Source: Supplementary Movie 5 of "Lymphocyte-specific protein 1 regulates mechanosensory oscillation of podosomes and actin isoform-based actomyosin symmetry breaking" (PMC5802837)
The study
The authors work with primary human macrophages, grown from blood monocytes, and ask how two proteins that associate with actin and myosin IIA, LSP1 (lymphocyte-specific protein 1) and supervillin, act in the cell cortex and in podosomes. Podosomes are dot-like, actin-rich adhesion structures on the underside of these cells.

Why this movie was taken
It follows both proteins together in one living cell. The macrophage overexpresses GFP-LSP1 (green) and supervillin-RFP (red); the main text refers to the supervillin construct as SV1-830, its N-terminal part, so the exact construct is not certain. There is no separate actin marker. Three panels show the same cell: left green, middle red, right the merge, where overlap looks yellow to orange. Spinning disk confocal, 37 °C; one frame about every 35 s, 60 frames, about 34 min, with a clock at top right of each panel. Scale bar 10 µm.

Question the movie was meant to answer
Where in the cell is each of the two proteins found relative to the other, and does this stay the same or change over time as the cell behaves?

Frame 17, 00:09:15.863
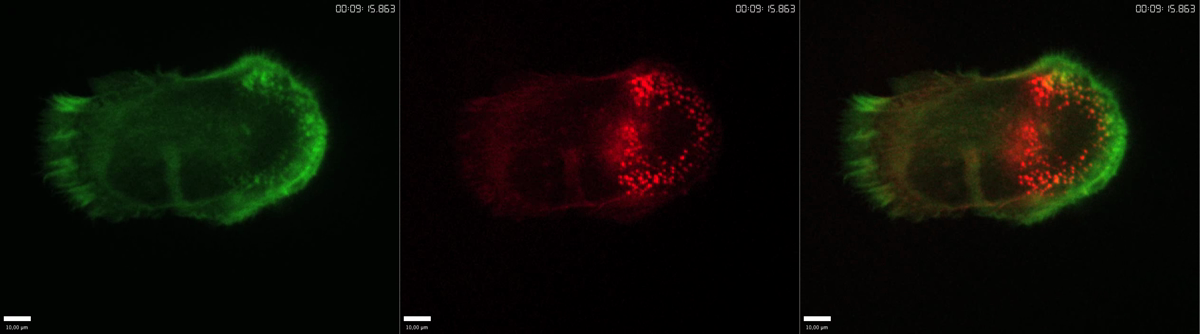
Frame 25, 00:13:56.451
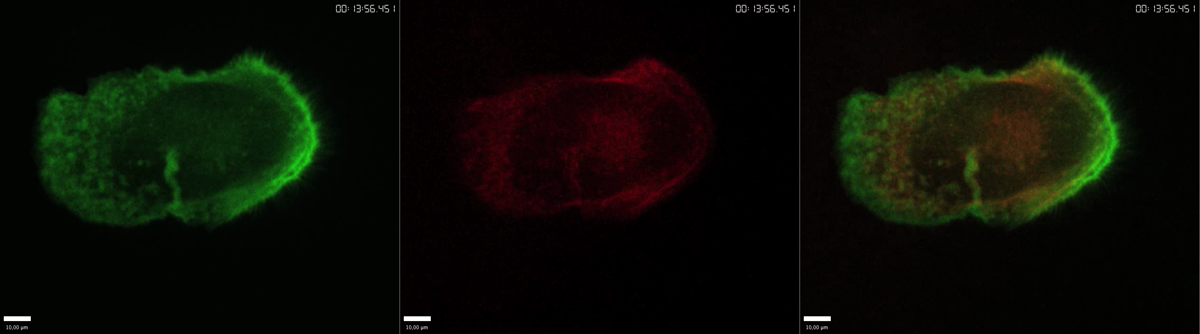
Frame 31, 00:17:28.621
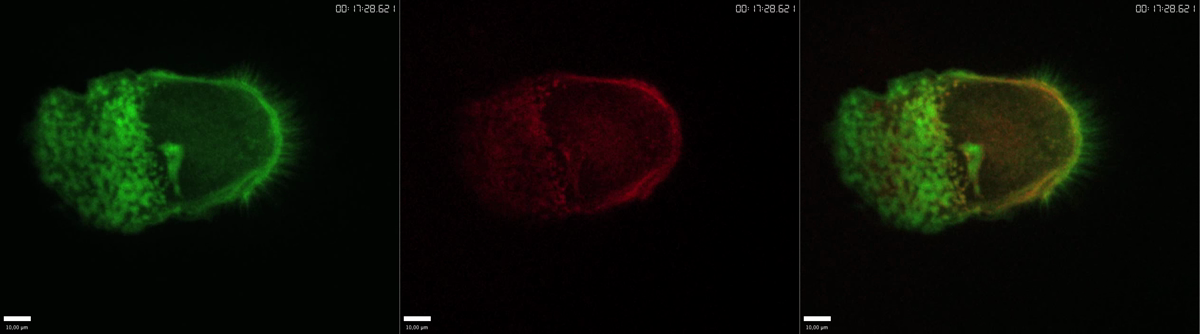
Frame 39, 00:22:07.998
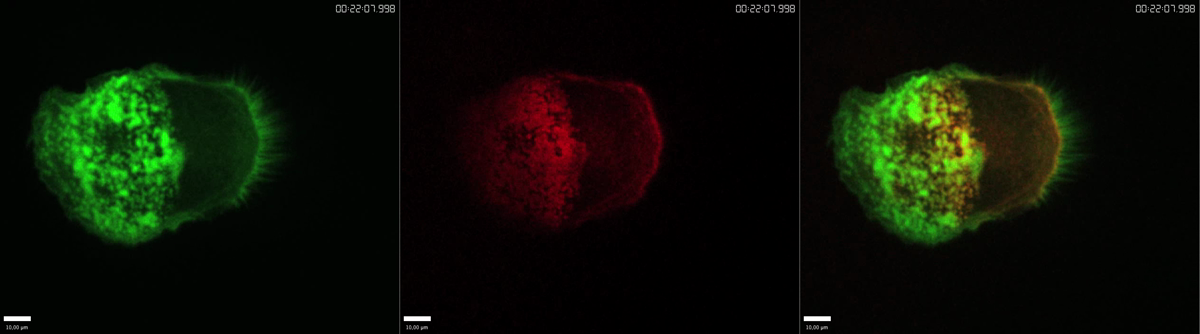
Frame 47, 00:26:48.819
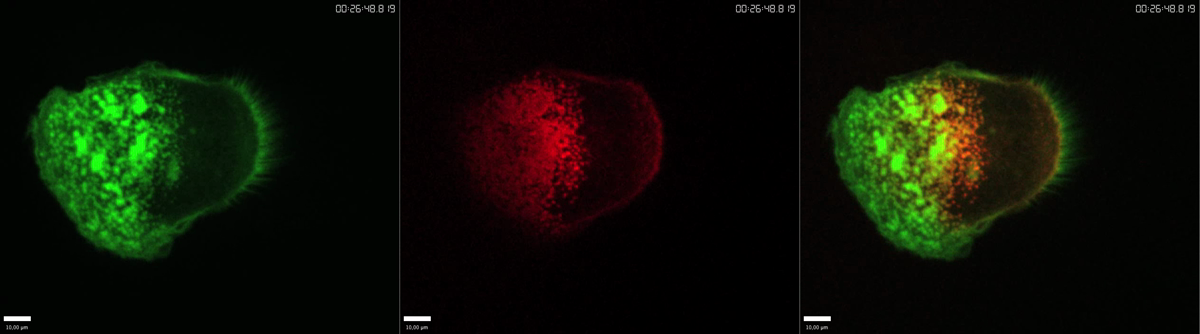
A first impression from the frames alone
Supervillin loads onto the rear cortex while cortical LSP1 declines. In the frames, supervillin is faint at this rim while it still bears podosomes. It builds into a cortical arc after they vanish and as retraction accelerates, and stays high until about the time the rear turns. LSP1 lines the rim earlier and dims as supervillin rises. Podosomal supervillin also increases later, so a simple swap between two limited pools does not fit. Inference: the cortex may pass from an LSP1-associated to a supervillin-associated contractile state. Both proteins are known to associate with actin and myosin IIA, but myosin is not labelled here.

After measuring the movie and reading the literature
Supervillin joins rear edge after podosomes disappear
In the one macrophage filmed, during one reversal, supervillin at least doubled along the retracting old front edge after the adhesion dots there had gone, while LSP1 at that edge first rose a little and faded only later; why this happens was not tested.

What could not be tested comes first. This is one cell and one reversal, with both proteins overexpressed. No membrane, actin or myosin marker exists in this movie, and none of the three other movies opened carries supervillin or LSP1. Cause and contractile state are therefore open.

A macrophage reverses. Its old front, on the right, loses podosomes and becomes the rear. The first reader saw supervillin build up along that rim while LSP1 declined.

The supervillin arc is real. The ridge, measured without relying on an exact edge position and starting at frame 24 when the podosomes are gone, doubles from 43 to 89 by frame 32. A fixed outer band gives up to fourfold, but the figure depends on the edge chosen: 1.5 to 4.8 in fifteen definitions, and only 1.1 with a noisy red-defined edge. I keep 'at least two-fold'. Bleed-through, saturation and registration do not explain it.

The LSP1 half needs correcting. LSP1 rises from 101 to 126 until frame 27, together with supervillin, and only afterwards falls to 60. The supervillin/LSP1 ratio at the ridge more than doubles and keeps rising to frame 43. A change of composition is seen; a swap is not.

Timing partly supports a link to podosomes. On 39 of 39 rays the rim loads after the last bright podosome. Yet rays that lose podosomes later do not load later; the relation has the wrong sign (rho -0.37). Loading is nearly synchronous, in frames 25-28. This speaks against supervillin stepping from each dissolving podosome to the adjacent rim, and fits either a common pool or fast contraction of the whole edge. Supervillin peaks at or after top speed on 39 of 41 rays, and a second small retraction brings no second rise, so it is unlikely to be the trigger.

Compaction remains a serious rival. LSP1 rises briefly too, and in one LSP1-knockdown cell an F-actin rim appears when podosomes vanish. An earlier retraction of similar length gave little rim supervillin, but it was slower and so not a matched control. The ratio change favours more than compaction, although LSP1 is not an inert reference.

The nearest known work is the source paper itself: fixed cells with supervillin along the rear cortex and tail, phosphorylated myosin in the tail, and a contractile-rear model, plus a shift to the periphery when alpha-cardiac actin is depleted. The movie's own supplementary stills were not available, and the 2012 supervillin-podosome paper could not be opened. What remains new is a live order of events in one cell: modest, and worth repeating with myosin and membrane markers.

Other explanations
1. Fast compaction or thickening of the cortex concentrates its proteins, about 30%, raised after the checks. For: near-synchronous loading on 41 rays; peak at or after top speed on 39/41; LSP1 also rises in f22-27; Movie 3 F-actin rim rises 45 to 63 (f40-42) on podosome loss, although this includes some remaining podosomes. Against: supervillin/LSP1 ratio rises in every edge definition and keeps rising after f30; local displacement does not predict local gain (rho 0.09, p = 0.56). LSP1 is no inert reference and may leave the cortex, so not excluded.
2. Supervillin triggers the retraction, about 8%. For: onset coincides with acceleration. Against: peak follows speed, no second rise in the second burst (f36-39, 1.3 um/min), ridge still high when the edge stands still.
3. Unmasking or focus change, about 12%. For: faint flank lines before f22; single plane. Against: ridge itself doubles from f24, when no podosomes are left.
4. Bleed-through, gain or noise: under 1%.
5. One-for-one swap of LSP1 and supervillin: against, both rise in f23-27 and both bands fall in f31-37.

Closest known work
Nearest opened: PMC5802837, the source paper. Same: supervillin at the trailing edge and rear cortex with pMLC in fixed cells; shift to the periphery when alpha-cardiac actin is depleted; contractile-rear model. Left as new: the live order in one cell (podosome loss, then joint LSP1/supervillin rise, then LSP1 decline).
PMC5863766 (keyword passages and abstract read): Dictyostelium myosin II accumulates at the rear before repellent-induced retraction and is required for it. Same: rear loading linked to retraction. Differs: myosin, and it precedes; here supervillin peaks after top speed.
PMC3367944 (Bhuwania 2012, supervillin and podosome turnover): tried, not in the open collection, not read; it could contain this.
PMC8595366 (abstract only): reversal of neutrophil-like cells and rear myosin II; no supervillin in the abstract.
PMC6192639 (keyword passages): supervillin antibodies; nothing relevant returned.

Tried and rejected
First low-threshold mask followed retraction fibres, values void. Red-defined edge jittered and put the arc outside the band; reported because it gives almost no band rise. A podosome threshold of 120 counted the arc itself as podosomes, so ray order in a check is void; redone with 160, above any red pixel of f24-32. 'Fourfold' narrowed to at least two-fold. Local podosome release tested and not supported (rho = -0.37). Local displacement against gain: no relation. Local top-speed frame against half-rise: no relation (rho 0.21, p = 0.20). Lagged speed correlation (r = 0.75) rests on one event.

